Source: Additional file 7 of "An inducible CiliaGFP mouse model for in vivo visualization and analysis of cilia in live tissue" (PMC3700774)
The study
The authors engineered a mouse carrying the cilia-localized somatostatin receptor 3 fused to GFP (Sstr3::GFP) in the ROSA26 locus. Cre recombinase removes a stop cassette and switches the label on, either in chosen cells or, in a germline CiliaGFP-ON line, throughout the body. They test it in several tissues, both live and fixed.

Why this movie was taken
It is part of the examination of males of the constitutively expressing line. It shows live sperm collected from the epididymis of a CiliaGFP mouse; a companion movie (Additional file 6) shows wild-type sperm. By the Methods, sperm were released into Whittens-HEPES buffer for 10 minutes, then capacitated for 1 hour with bicarbonate and BSA. Imaging is differential interference contrast (grey, transmitted light), so no GFP or other marker is seen. Single panel, 100 frames, stated as 10 fps; no printed clock or scale bar.

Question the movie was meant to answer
How do the sperm and their flagella behave in a mouse carrying the Sstr3::GFP label, for comparison with wild type?

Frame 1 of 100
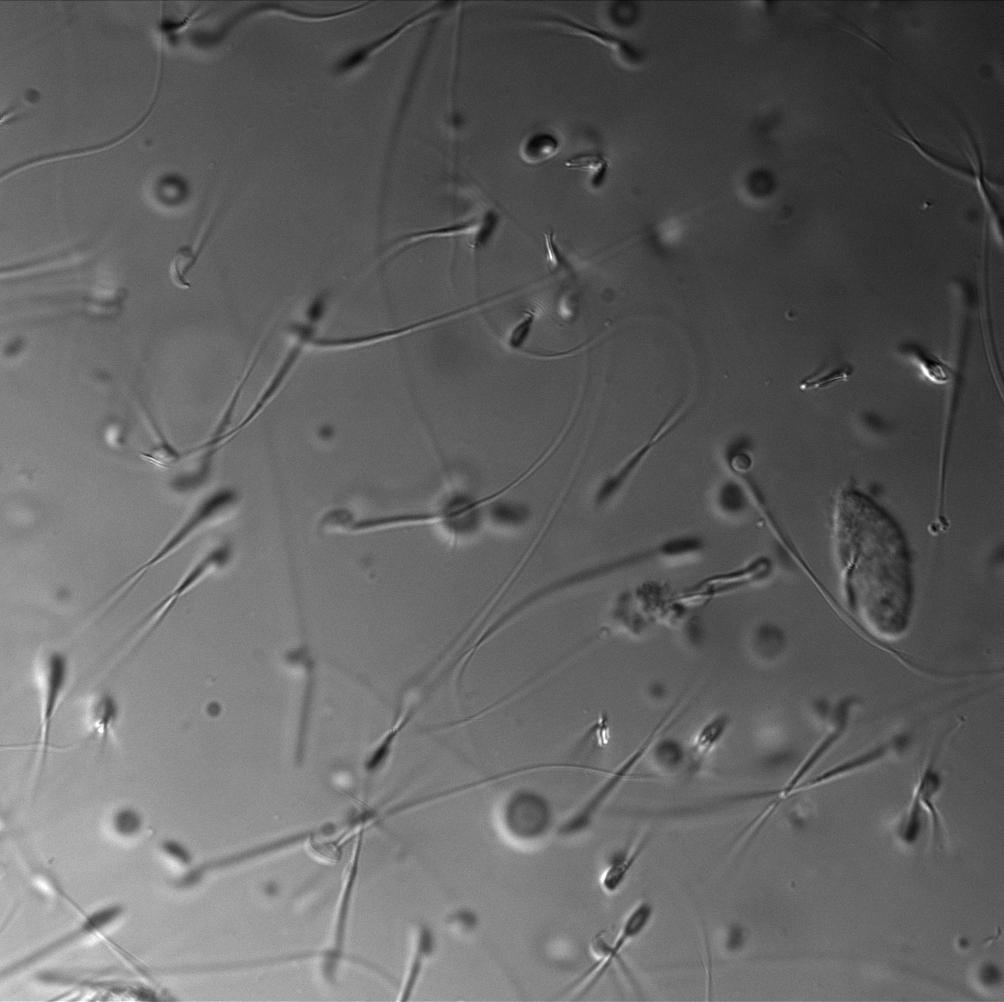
These are mature mouse sperm after an hour under capacitating conditions, scattered singly and lying at many depths in the fluid. Each cell carries a hooked head holding the paternal genome and acrosome, a mitochondria-packed midpiece and a long, tapering principal piece. Inside the flagellum, dynein motors slide the doublets of a 9+2 axoneme; switching activity between its two sides sends bends toward the tip and pushes the cell forward. From other work, bicarbonate stimulates soluble adenylyl cyclase, raising cAMP and PKA activity, while BSA removes membrane cholesterol; calcium entry through CatSper then supports deep, hyperactivated bends.

The experiment asks whether carrying Sstr3::GFP, a G-protein-coupled receptor fusion, disturbs flagellar form or beating. DIC cannot show whether the fusion reaches the sperm tail.

Hooked heads and long, continuous tails indicate that gross assembly has succeeded in many cells. Several flagella appear doubled, crossing near the midpiece and fanning apart. The core of such a tail turns from dark to bright at the crossing, which fits one flagellum tilting through the focal plane better than a tail blurred between two bends. One sperm beside a granular clump is folded into a tight hairpin. Rounded bodies and a large granular body are probably epididymal cells or debris. A single frame cannot show which cells are beating.

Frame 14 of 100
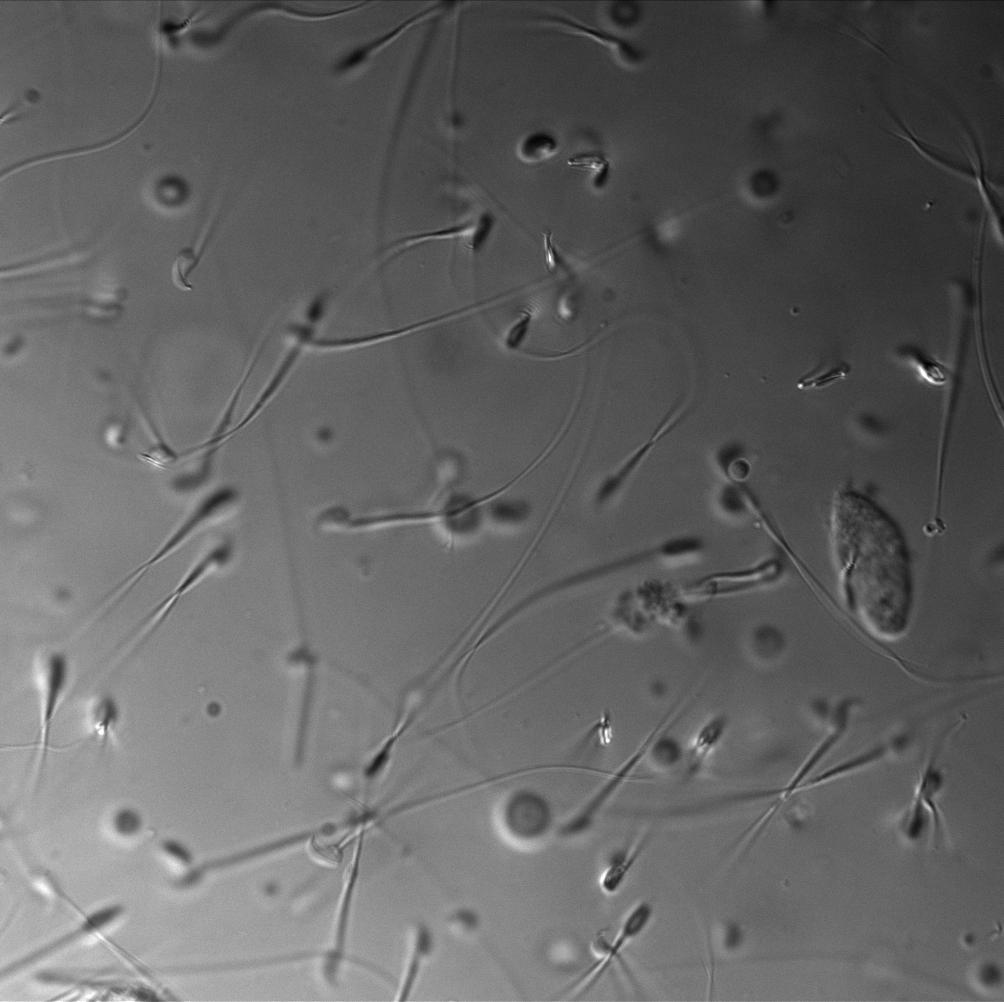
Most of these sperm are not visibly beating. Over a nominal 1.3 s their heads keep position and their tails repeat the same outline in every frame, moving less than a tail's width, whereas a progressive mouse sperm in other preparations would cover roughly a body length. The doubled tails do not change phase either, so each is probably one still flagellum tilted through focus. In the wild-type companion movie, by contrast, nearly every tail takes a new shape from one frame to the next.

The clear exception is the sperm beside the granular clump. Its thick, looped proximal region dips at frames 2, 5, 8 and 12 and recovers each time, about every 0.3–0.4 s as sampled; 10 fps could alias a faster rhythm. Its two limbs stay parallel and sharp in each pose, so this is a hairpin-bent flagellum driven by dynein, caught in brief exposures. A second sperm, near the far end of that tail, rocks slightly, by its own beat or by being tugged.

The still cells may be dead, short of ATP or never activated; the movie cannot say which, nor blame Sstr3::GFP.

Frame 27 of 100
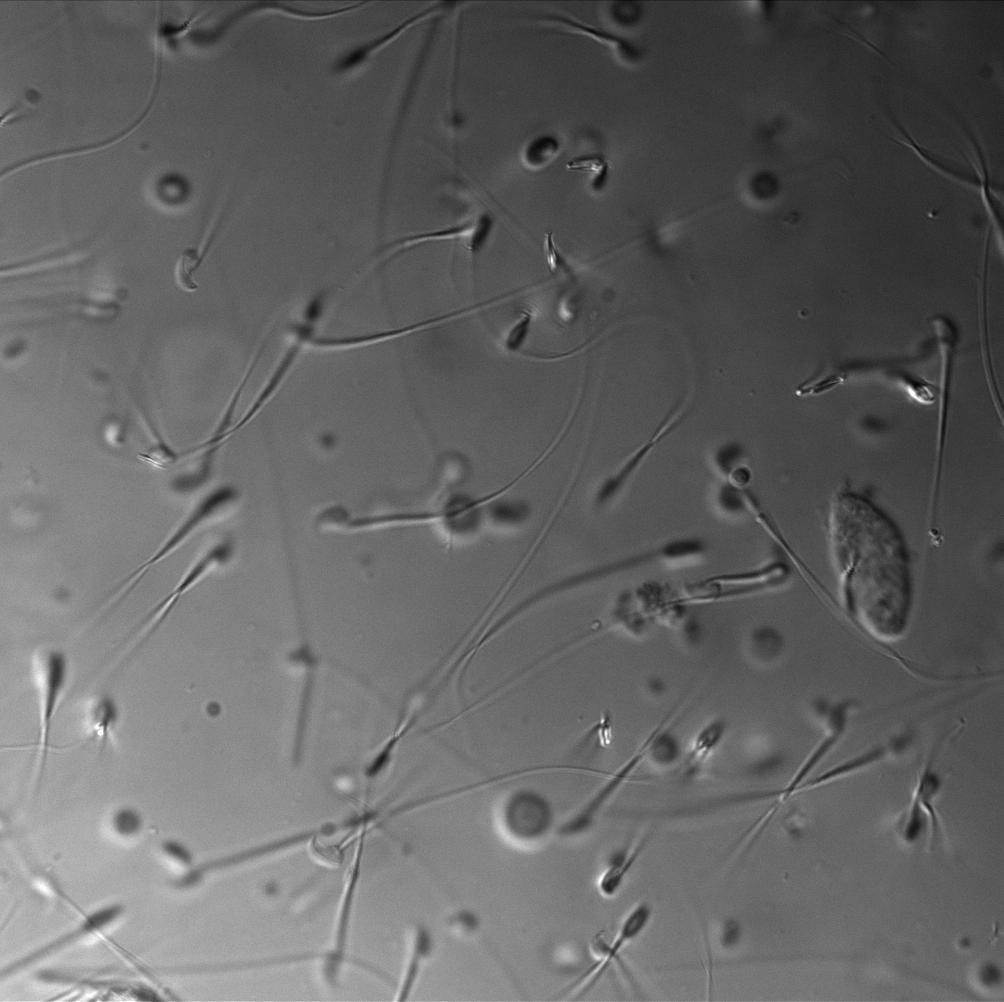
A motile sperm now enters a field that was almost entirely still. A thick, defocused, bent sperm region appears from beyond the field at about frame 20, wavers near the edge until frame 25, and then pushes past the nearer of two compact heads by frame 27. It is probably the front of a free sperm swimming at another depth, so some cells may convert bends into travel. However, it could instead be a folded tail belonging to the rod-like sperm it crosses, whose upper end drops at the same time; contact, flow or that cell's own bending could explain the drop.

The hairpin sperm beside the granular clump keeps swinging, dipping at frames 15, 18, 21, 23 and 25 and rising again by 27. Its two limbs move together, so the fold behaves as one stiff unit, and the bending is probably produced by the flagellum beyond it. The repeat of 0.2–0.3 s is only the rhythm as sampled.

Most other sperm, including those with doubled tails, keep both position and shape, with no visible beat.

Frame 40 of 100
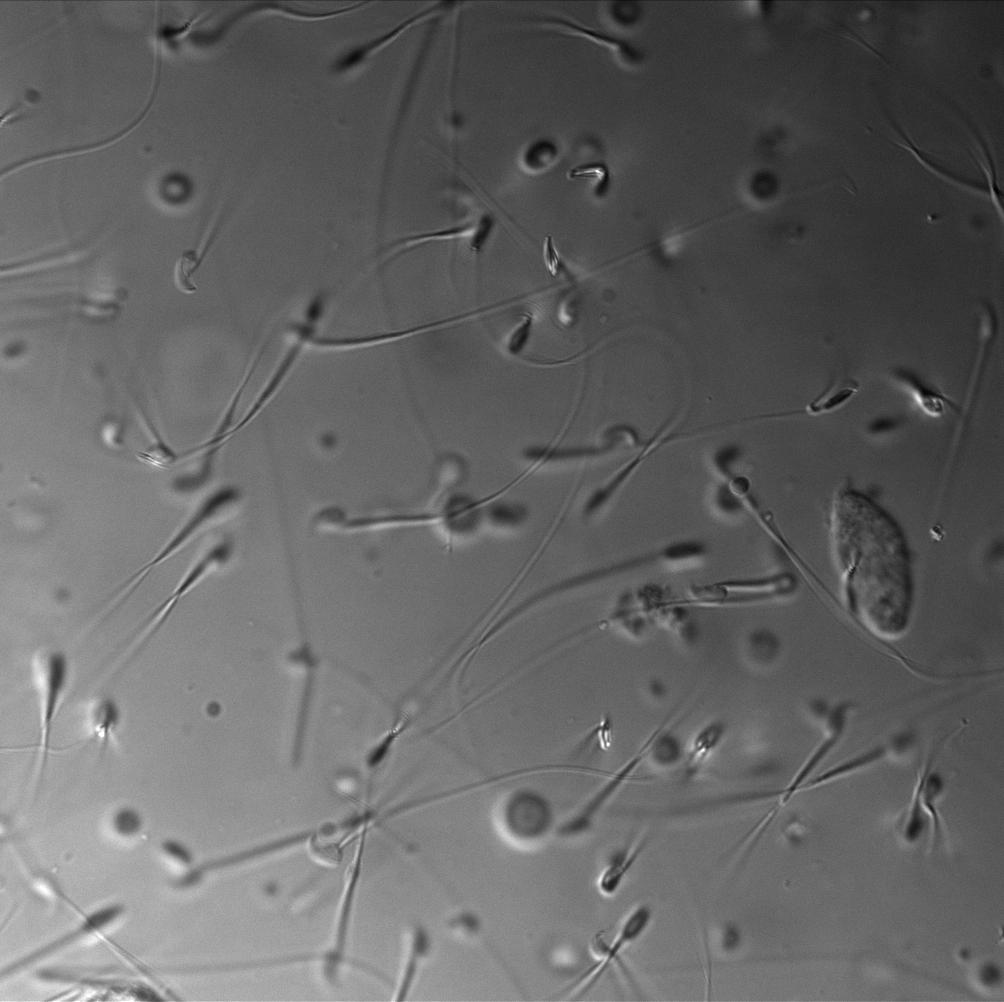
A free sperm is now clearly converting flagellar bends into progress, swimming away past the compact heads by roughly half a body length in about 1.3 s. It leaves the rod-like sperm behind, which rules out a folded tail of that cell.

This swimmer leads with a thick, straight segment, carries a hook-like curl behind it, probably its sickle-shaped head, and trails a thin tail. Most likely its flagellum is folded near the midpiece–principal piece junction, so the midpiece travels fold first with the head beside the trailing principal piece. In Odf4-null mice, such hairpin sperm retain a large cytoplasmic droplet and swim backward on a motile principal piece, with an immotile midpiece; hairpins also occur in some wild-type sperm and become commoner in dilute medium (PMC9941515). This movie cannot assign a cause. The front tilts down and back up between frames 36 and 40 while the tail sweeps, as expected when side-to-side bending also yaws the cell.

The rod-like sperm turns about its lower end and the compact heads shift as the swimmer passes, probably carried by contact or flow. The granular-clump cell dips at about frames 31, 34 and 37. Most others stay still.

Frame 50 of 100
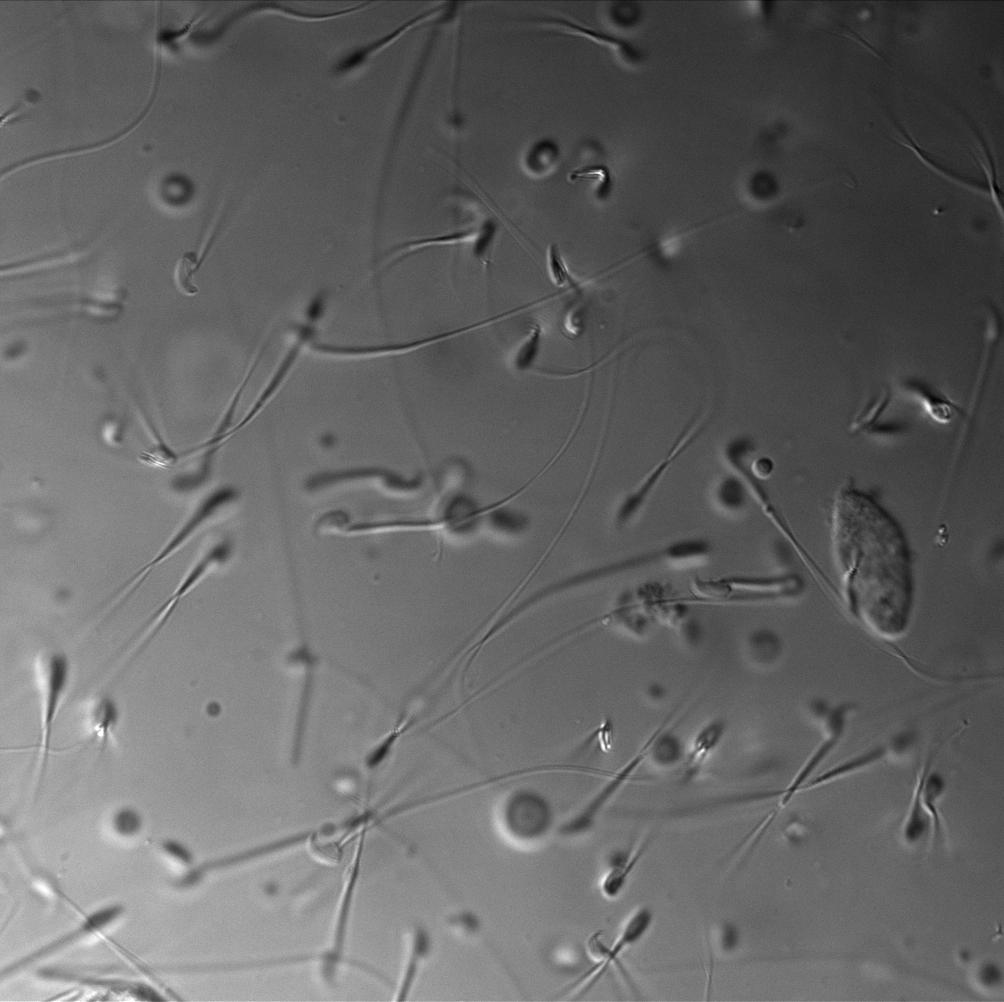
The free sperm keeps converting flagellar bends into progress, crossing above a hook-headed cell and advancing in about 1 s by nearly three lengths of its thick front segment, or about five head lengths. It now shows more clearly how it swims: at frame 42 a closed hairpin leads and a dense, edge-on head trails beside the tail. The head arches one way at frame 40 and the other from 46 to 50, suggesting that the cell rolls about its axis, as mouse sperm often do in other studies (PMC4354980). Dynein-driven bending evidently still produces thrust behind the fold.

The granular-clump sperm has a similar hairpin, its hooked head now clear of the clump; it dips at frames 41, 43, 46 and 49 and rises between dips. The rod-like sperm's lower end shifts by only a fraction of a head length and one compact head swings round, both in the swimmer's wake, so these cells are loosely held and probably moved passively; neither shows a beat of its own. Most others are motionless. Whether folding relates to Sstr3::GFP cannot be judged from single cells.

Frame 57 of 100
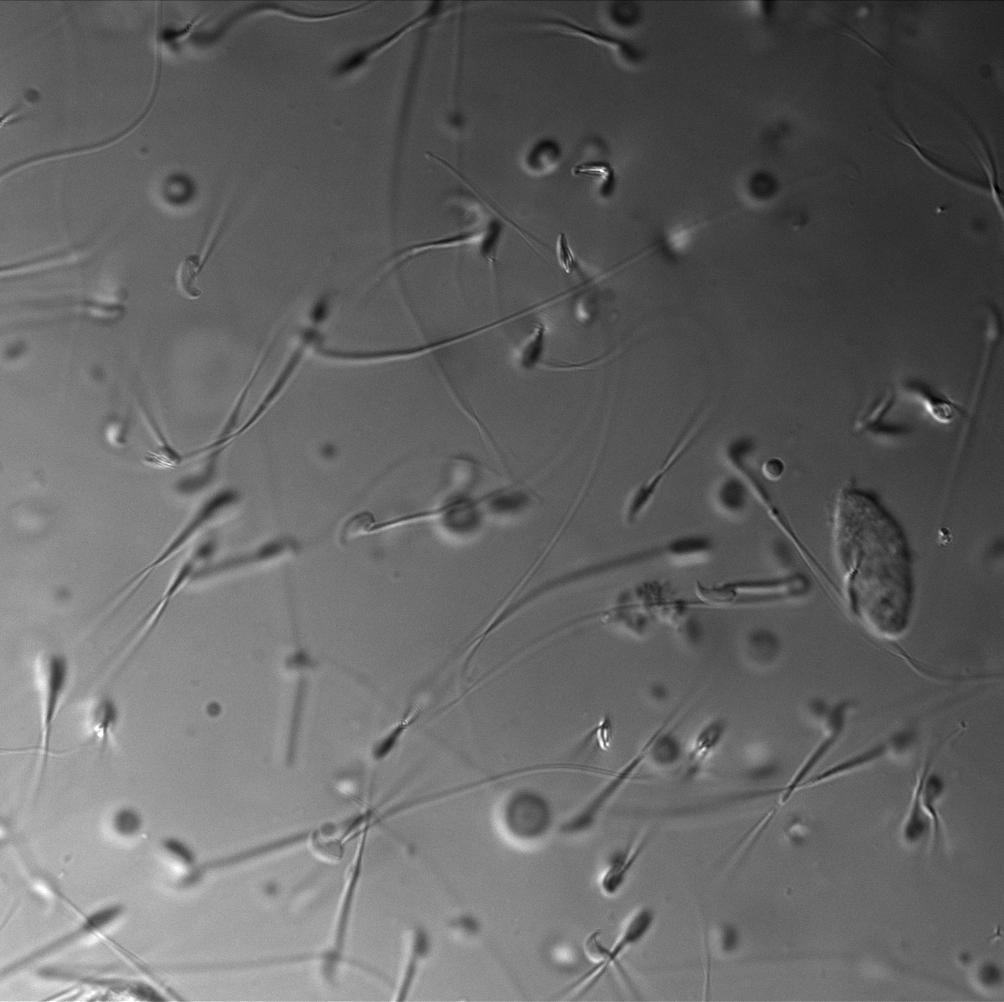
The free sperm keeps converting its flagellar beat into steady progress, moving past the hook-headed cell by nearly one and a half front-segment lengths in 0.7 s, somewhat slower than before, and is now close to a pair of sperm. The fold still leads and the tail trails behind, arching over the neighbour. Its front tilts repeatedly, while the head bows one way at frame 50, the opposite way at 52, looks dense and edge-on at 53, and bows back by 56. This strengthens the case for rolling about the cell's axis, with one apparent turn in about 0.6 s, unless sampling hides faster turns.

The hook-headed cell slides gradually toward its own tail, by more than half a head length. It begins to move only as the swimmer crosses its head, and its own flagellum shows no bending wave, so contact or flow is probably carrying a loosely held, inactive cell. The granular-clump cell dips at frames 52 and 55, recovering each time, so its dynein-driven swing repeats at about 0.3 s as sampled. Most others lie still, including the doubled tails.

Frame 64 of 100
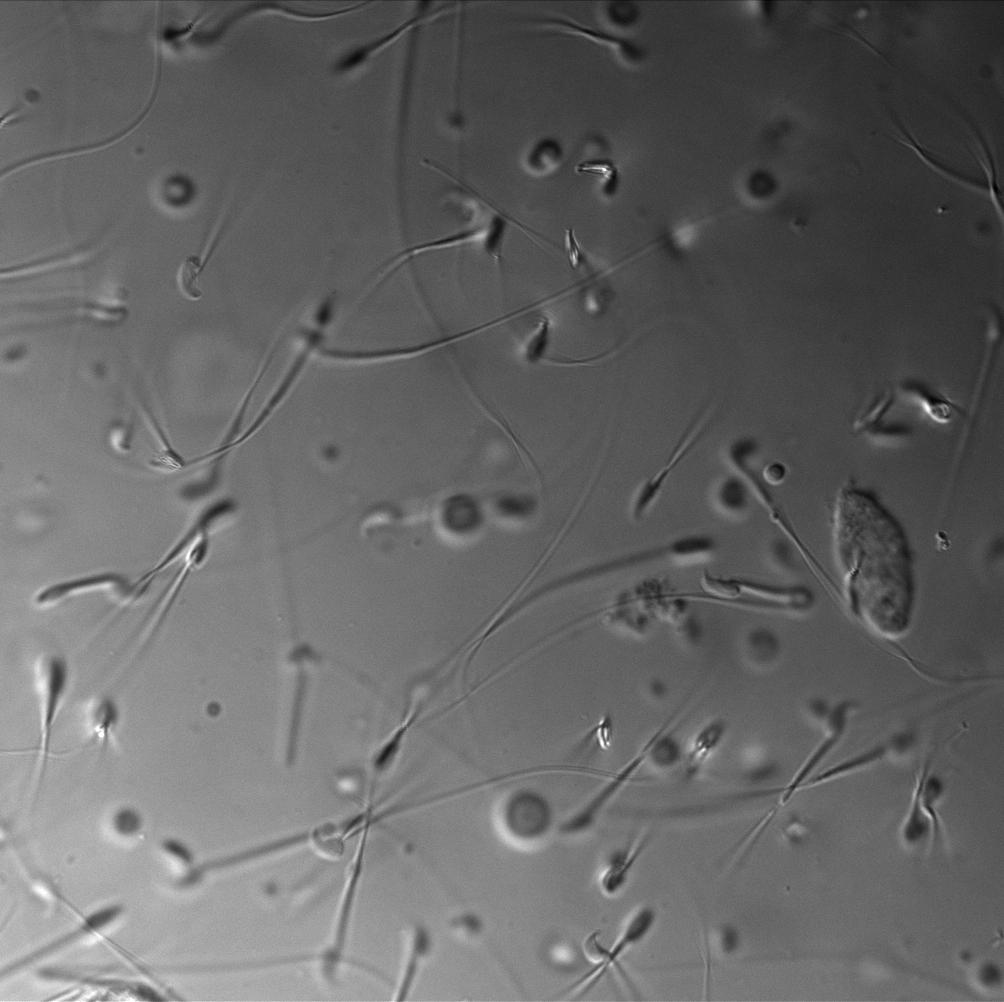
The folded swimmer pushes through the pair of sperm and comes out beyond them, advancing nearly two front-segment lengths in 0.7 s, a little faster than in the last interval. Its flagellum therefore keeps producing thrust while crossing its neighbours' tails, probably at a slightly different depth, as it is blurred during the crossing and sharp by frame 64. Its front yaws from shallow to steep at frames 59 and 63, recovering each time, and its curled head bows to opposite sides at frames 58 and 61, again consistent with rolling.

One of the pair is displaced: its blurred head turns into a sharp, edge-on profile from frame 61, just as the swimmer passes, so contact or flow has probably tipped it. Its flagellum shows no beat before or after. The hook-headed cell slides further tailward and leaves the focal plane, confirming that it is loose.

The granular-clump cell dips at frames 58, 60 and 63, so its swing still repeats every 0.2–0.3 s as sampled. That would be about 4 Hz, close to a hyperactivated mouse sperm in another study (PMC4354980), but sampling could hide a faster beat. Most others are still.

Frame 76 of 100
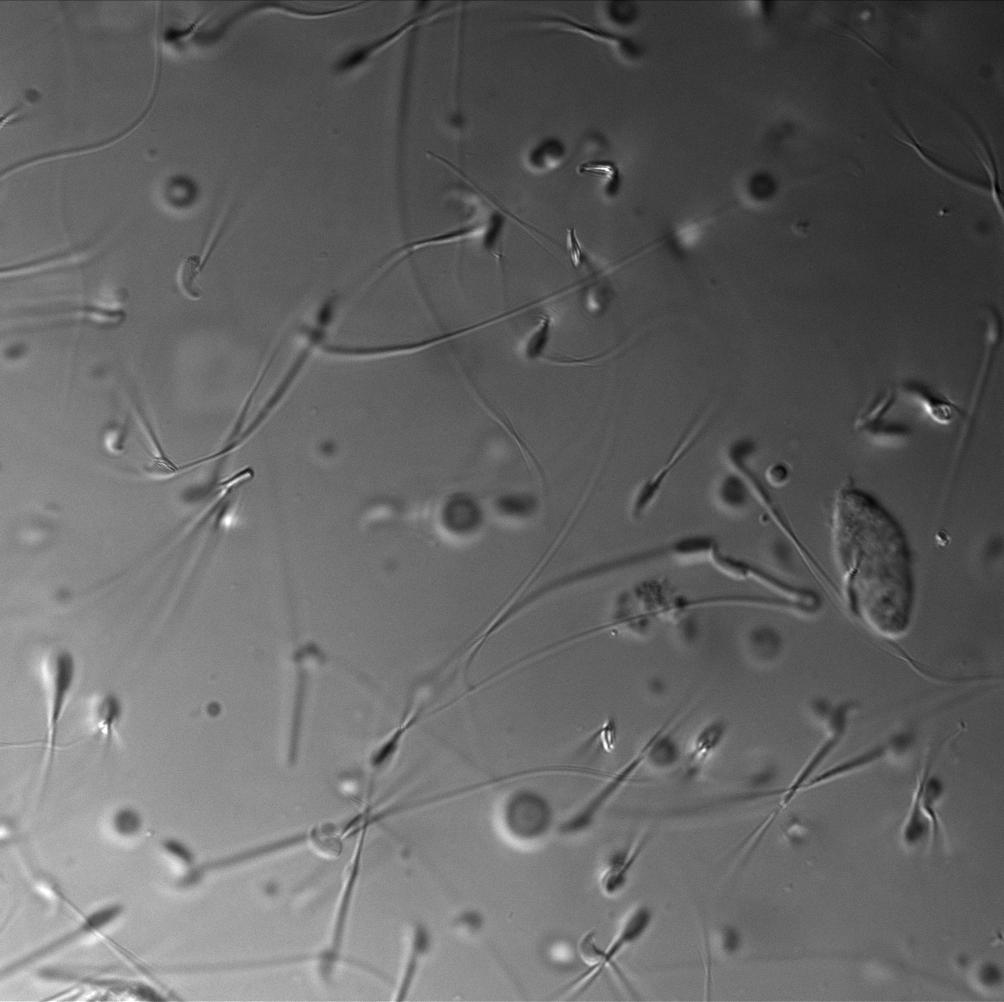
The folded swimmer keeps producing thrust and leaves the field, its front crossing the edge by frame 66 and its head by about frame 70. It covers about one and a half front-segment lengths in 0.6 s, at an undiminished pace. Its thin trailing tail, probably the arc still visible near the pair, curves one way at frame 72 and the opposite way at 74, as expected when dynein activity switches between opposite sides of the axoneme.

The pair tips again at about frame 69, as that tail sweeps across them: the upper head sharpens into a narrow edge-on profile while its neighbour turns and blurs. Their tails now fan out of focus, probably because the tipped cells point away from the focal plane, and the new pose then holds without visible beating.

The granular-clump cell keeps dipping, at frames 65, 68–70 and 73–74. Its fold, nearly closed at 67 and again at 72, opens to roughly 30° by 74 and stays partly open at 76, swinging the hooked head up beside a neighbour's head. The fold therefore flexes like a hinge, although the midpiece limb itself stays straight. Most others are unchanged.

